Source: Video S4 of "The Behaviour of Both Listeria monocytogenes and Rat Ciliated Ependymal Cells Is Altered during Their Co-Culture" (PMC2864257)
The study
The authors grow ciliated ependymal cells, the cells that line the brain ventricles, from newborn Wistar rat brains. They add different strains of the meningitis-causing bacterium Listeria monocytogenes and use high-speed video and scanning electron microscopy to examine the cilia and the bacteria. They measure ciliary beat frequency and beat amplitude (the distance travelled by the cilium tip in each beat).

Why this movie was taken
It shows cells about two weeks in culture after 3 hours at 37°C with the wild-type strain EGDe, added to a final 1×10^8 cfu/ml. Companion movies show cells in medium alone, another wild-type strain at 3 hours, and EGDe at 2 hours. It is a single greyscale light-microscope view (32x objective) with no fluorescent marker or colour code described. Recording was at 500 frames per second, played back in slow motion; if every frame was kept, frames are 2 ms apart and the 118 frames cover about 0.24 s, but this is not stated. No clock or scale bar is visible in the frames supplied.

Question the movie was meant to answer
After 3 hours together, how are the bacteria arranged relative to the cilia, and how do the cilia and bacteria move?

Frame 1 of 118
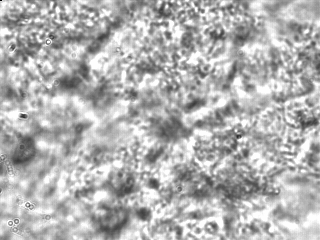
Rat ependymal cells form the ventricular lining, and each multiciliated cell carries a tuft of motile cilia on the surface facing the fluid. In each cilium, dynein motors slide microtubule doublets to drive a forward stroke and a recovery stroke, which moves cerebrospinal fluid along the wall. In other work, rat ependymal cilia beat at about 36 Hz at 37°C (PMC3555703); at 2 ms per frame that would take about 14 frames per beat. The experiment asks whether *Listeria* EGDe, after 3 hours, lies loose in the fluid or gathers among the cilia, and whether the cilia still sweep through their normal arc. Attached bacteria could load or entangle cilia, while toxins such as listeriolysin O could injure the cells that power them.

The culture is now a crowded, uneven layer. Dense granular patches over much of it probably combine cilia seen end-on, bacteria and rough cell surface, while smoother areas between them probably lie out of focus or lack cilia. The sharp refractile pairs and the short string near the culture's sparser side are not *Listeria*: the same marks sit in the same places over the bacteria-free control, so they are dirt in the optics. Without labels, single cilia cannot be separated from bacteria here, and one still frame cannot show beating; coordinated, repeating motion will have to distinguish them.

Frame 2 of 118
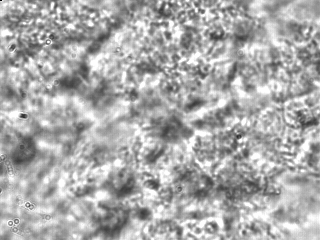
The cilia are probably beating: within this one step, the fine grain of the dense patches reorganises while the darker cell bodies and smooth areas between them hold position, so the whole culture has not shifted. In the central-lower patches, rounded grains give way to short oblique streaks, and curved, hair-like lines appear beside a compact dark body, as expected if cilia are bending through the focal plane. At 40 Hz and 2 ms per frame, this would be about one-twelfth of a beat, enough for dynein-driven sliding to move a tip by a micron or more. Brownian motion would move a free bacterium far less, though beating cilia could carry attached bacteria along.

The granular carpet in the upper corner behaves differently: its grains keep their arrangement but slide slightly together, as if they are carried on something that moves beneath them. Two frames cannot give direction of beat, frequency or amplitude.

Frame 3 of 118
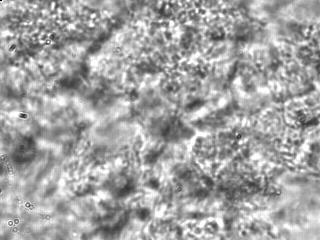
Cilia in the central and lower culture are probably still moving through their stroke, while much of the surrounding surface stays put. Fine parallel streaks beside the central dark cell body fade within this step, and a bright curved edge replaces them. Below, the hair-like arcs around the compact body give way to a fan of oblique streaks. The bright, branched gap beside the central cell holds its place, so local bending of cilia through the focal plane explains this better than the culture shifting. Neighbouring tufts are probably at different phases, but three frames show no complete beat, direction or amplitude.

The granular carpet in the upper corner keeps its arrangement but slides a little further the same way, so its grains are moving together rather than resting on a still surface. They could be cilia, or bacteria carried on cilia. No grain can yet be followed riding on a single cilium, so bacterial attachment remains unproven.

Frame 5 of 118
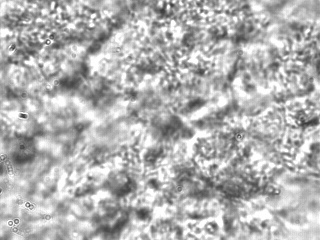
Cilia around the central dark cell are probably still bending through their stroke while the cell bodies beneath stay in place. Below and beside that cell, blurred texture sharpens over two steps into several fine, parallel, bent lines, as expected if neighbouring cilia swing into the focal plane together. The bright V bordering the adjacent granular patch breaks up while the branched gap above it persists, so the V was more likely light bent by moving cilia than a fixed cell junction. At 2 ms per frame and an assumed 40 Hz, this interval would be about one-sixth of a beat, too short to read an amplitude.

Part of the upper-middle carpet also turns from grains into short oblique streaks. The carpet in the upper corner now slides back the way it came, with its grains still in the same arrangement: its swing has reversed, as a sheet rocked by cilia would. The moving grains could be cilium tips or bacteria carried by them; none can be followed as a separate *Listeria*.

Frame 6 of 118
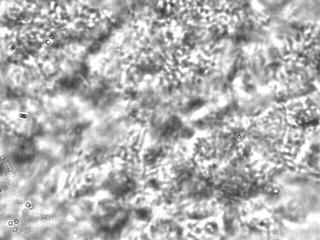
Cilia beside the central dark cell are probably still mid-stroke, with neighbours bending together: a set of fine, nearly parallel lines along that cell's flank becomes sharper and more upright in this step, while the cell body holds still. This continues the swing noted at frame 5 and shows no reversal yet. One 2 ms step is only a small part of a beat at the assumed 40 Hz, so the modest change does not imply slow cilia.

Toward the culture's edge, a stack of short oblique streaks almost keeps its place. These may be cilia near a turning point, stalled cilia, or rod-shaped bacteria lying on the surface; later frames should separate these. Nearby, two bright grains on the margin of a dark granular patch shift very slightly inward together while a sharp ring close by stays fixed. They could be *Listeria* or cilium tips moving as a unit, but the shift is too small to show attachment.

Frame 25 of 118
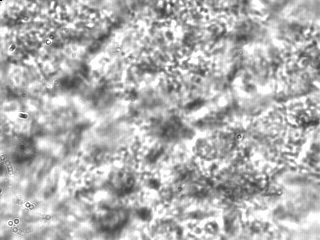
Cilia around the central dark cell are beating cyclically and fast: the nearly parallel shafts along its flank, seen at frame 6, reappear near frames 14 and 22, with rounded grains in between and again by frame 25, as the shafts swing through the focal plane and tips come into view. A return every 8 frames means about 63 Hz if every frame was kept. The neighbouring granular patch regains and loses its bright curved rim more slowly, about every 10 frames. The cell bodies stay put, so dynein power is not lost in this region after 3 hours.

At the margin of the dark granular patch, a bright grain with a short, dark shaft runs round a small closed path about every 10 frames, reaching the same turning point near frames 3, 15 and 25. It is therefore held by a moving cilium, as a tip or an attached *Listeria*. The carpet in the upper corner is moving too: it swings back and forth about every 9 frames, its grains keeping their arrangement and moving in step. It looks unchanged between frames 6 and 25 only because about two full swings have passed. A sheet of bacteria or tangled cilia carried on beating cilia would move like this; settled bacteria would not.

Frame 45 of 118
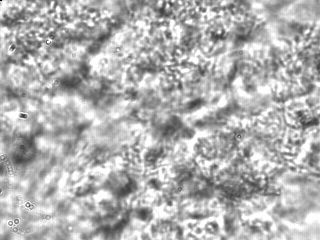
The cilia around the central dark cell keep a steady beat, with no lasting change in the layer: the shafts return near frames 30 and 38 and again by 45, still 8 frames apart. Below that cell, rounded grains at frames 40 and 41 give way over about three frames to fine curved lines in ordered, nearly parallel sets. Neighbouring cilia probably swing together into the focal plane as dynein sliding bends their axonemes. Because grains and lines alternate in one place, many grains here are better read as cilium tips or shafts seen end-on than as settled *Listeria*.

At the dark patch's margin, the bright grain completes two more loops, reaching its outer turning point near frames 36 and 45 as its shaft sharpens. This short, closed path fits a tip or bacterium held by a moving cilium, not free drift, but cannot identify it. The upper-corner carpet goes on swinging as one sheet about every 9 frames, so immobile bacteria or stalled cilia do not explain it.

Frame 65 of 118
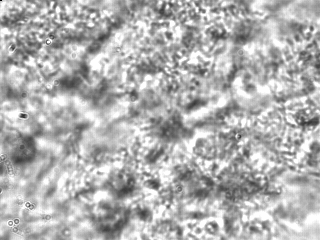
The ependymal cilia around the central cell are still beating, with no sign of progressive failure. Along that cell's flank, nearly parallel shafts return near frame 54 and again at 62 and 63, then give way to grains by frame 65, some now speckling the cell's shadow. The rhythm has stayed at 8 frames, and the shafts sharpen once per cycle in the same pose, so about 63 Hz is probably the true beat frequency here rather than a count of two crossings per beat.

At the culture's far upper edge, blurred texture sharpens into short oblique shafts and dark grains, and this repeats about every 9 frames, so cilia there beat too. The bright grain stays at the dark patch's margin, supporting tethering rather than free drift. Small dark bodies above the central cell, in focus on many frames from about 50 to 66, shift back and forth by up to most of a body width, so something moving holds them; they could be cilium tips, *Listeria* or debris. The upper-corner carpet keeps swinging as a sheet, which fits material riding on cilia, although what it is made of is not shown.

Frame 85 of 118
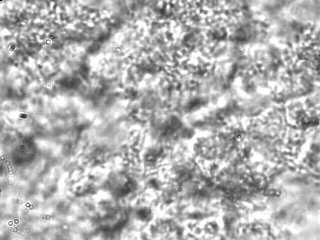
Cilia around the central cell are still beating in ordered groups, with no visible loss of coordination since frame 65. Parallel, bent shafts return near frames 69 and 77; rounded grains at frame 81 then blur over about two frames and resolve into shafts again at frames 84 and 85, while the cell bodies hold still. Dynein is driving the same bend once every 8 frames, about 63 Hz if every frame was kept, and the interval has barely changed since the start. Beat amplitude remains unreadable without a side view or scale.

The grain at the dark patch's margin stays tethered, and its shaft is sharper again, consistent with a cilium or an attached rod-shaped *Listeria*. The dark bodies above the central cell drop out of focus around frames 68 to 74, return by 78 and are visible again, slightly displaced, at 84 and 85, as objects lifted and lowered by cilia would be. The upper-corner carpet still swings back and forth as a sheet.

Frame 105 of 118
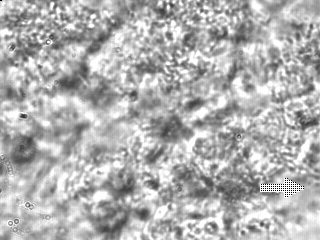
The ependymal cilia are still beating in ordered groups, and the culture has not visibly deteriorated since frame 85. Along the central cell's flank, near-parallel shafts return near frame 93 and again around frames 100 to 102, then break into rounded grains by frame 105 while the cell body stays put. Dynein is repeating the same bend on the same 8-frame schedule; amplitude remains unmeasured.

Along the lower margin of the dark granular patch, a row of short, dark, nearly parallel rods stands out through frame 102, then blurs and breaks up by frame 105. Cilia swinging through focus would explain this, but *Listeria* held on moving cilia could look the same.

An added arrow, present from frame 98, now covers the tethered grain I was following. The same arrow appears at the same place in the bacteria-free control, so it does not single out this grain or mark attached bacteria. The upper-corner carpet continues to swing as a sheet.

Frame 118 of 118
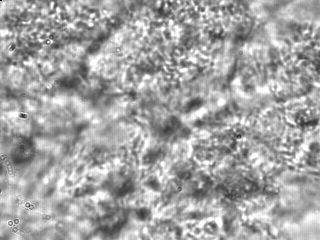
The ependymal cilia keep beating to the end of the clip, so dynein-driven bending continues after 3 hours with EGDe. Around the central cell, shafts stand out at frames 108 to 110, give way to grains by 112 and 113, blur at 114, and become fine, nearly parallel bent shafts again by 116 and 117, while the cell body stays put. The 8-frame rhythm, about 63 Hz if every frame was kept, is therefore intact at the end; amplitude remains unmeasured.

The added arrow points outward to frame 106, upward at 107 and inward from 108 to 116. The same sequence is laid over the companion clips, including the control, and the cilia keep their schedule right through it, so it is not a response of the cells; it may indicate beat directions in general or belong to the recording display. Once it disappears, the bright grain and its short shaft are still at the dark patch's margin, consistent with a cilium, perhaps carrying *Listeria*.

The upper-corner carpet is still swinging as a sheet, in step across its width. That fits bacteria or tangled cilia riding on beating cilia better than settled bacteria, but this unlabelled view cannot say which.

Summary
Ependymal cilia move fluid over the ventricle wall as dynein slides microtubule doublets and bends each shaft. In this culture they beat throughout the clip, about 0.24 s; the lamp flickers every 5 frames, as 100 Hz mains lighting would at 500 frames per second, so every frame was probably kept. Beside the central cell, neighbouring shafts swung into focus together every 8 frames (near frames 6, 14, 22, 30, 38 and so on to 117), about 63 Hz, while the cell bodies held still. Most of the field moved at 8 to 10 frames per cycle, with a typical rate of about 55 Hz, and no component at half that rate stood out, so these are probably whole beats. The upper-corner carpet was not still: it swung as one sheet about every 9 frames, its grains in step. A grain at the dark patch's margin ran round a small closed path about every 10 frames. Neither the rhythm nor the extent of movement faded.

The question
The movie answers partly. Cilia clearly still beat after 3 hours, with no slowing: the medium-only control gives about 30 to 35 Hz and EGDe at 2 hours about 45 Hz, although these are single fields. The bacterial arrangement is less clear. Granular material crowds most of the ciliated surface and moves at the ciliary rhythm, whereas moving tufts in the control are separate islands on a smooth background. The corner carpet and the tethered grain move as *Listeria* held on cilia would; in the companion EGDe clip at 2 hours, the authors describe chains attached to and moving with the cilia. Cilium tips could look the same here, so attachment is probable but not proven. The added arrow (outward at frames 98–106, upward at 107, inward at 108–116) appears in the same place in the control and does not mark bacteria. Reduced amplitude cannot be judged from this oblique, unscaled view.

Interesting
1. The upper-corner carpet keeps its grain pattern while swinging in step across its whole width. Bacteria linked to one another could tie many cilia into one sheet; in other work, EGDe aggregates through its surface protein ActA (PMC3561219). Cilia entangled without bacteria are the alternative. The coherent swing is clear; its cause is a guess. Labelled EGDe and an *actA* mutant, before and after washing, would test it.

2. Streaks at the culture's edge sway only slightly, about every 9 to 10 frames, while shafts beside the central cell sweep several times further. Bacterial load, crowding or viewing angle could restrict them. The difference is clear; its cause is not. Side-view tracking of tip paths with labelled bacteria would test load.

3. Neighbouring sites keep different rhythms: about 8 frames beside the central cell, 9 in the upper corner and 10 at the dark patch, although each group moves together. Coupling is probably strong within a tuft or sheet and weak between cells. The central difference persists over about 14 beats, so confidence in it is fair. Longer recordings with phase maps, with and without bacteria, would test whether infection changes coupling.

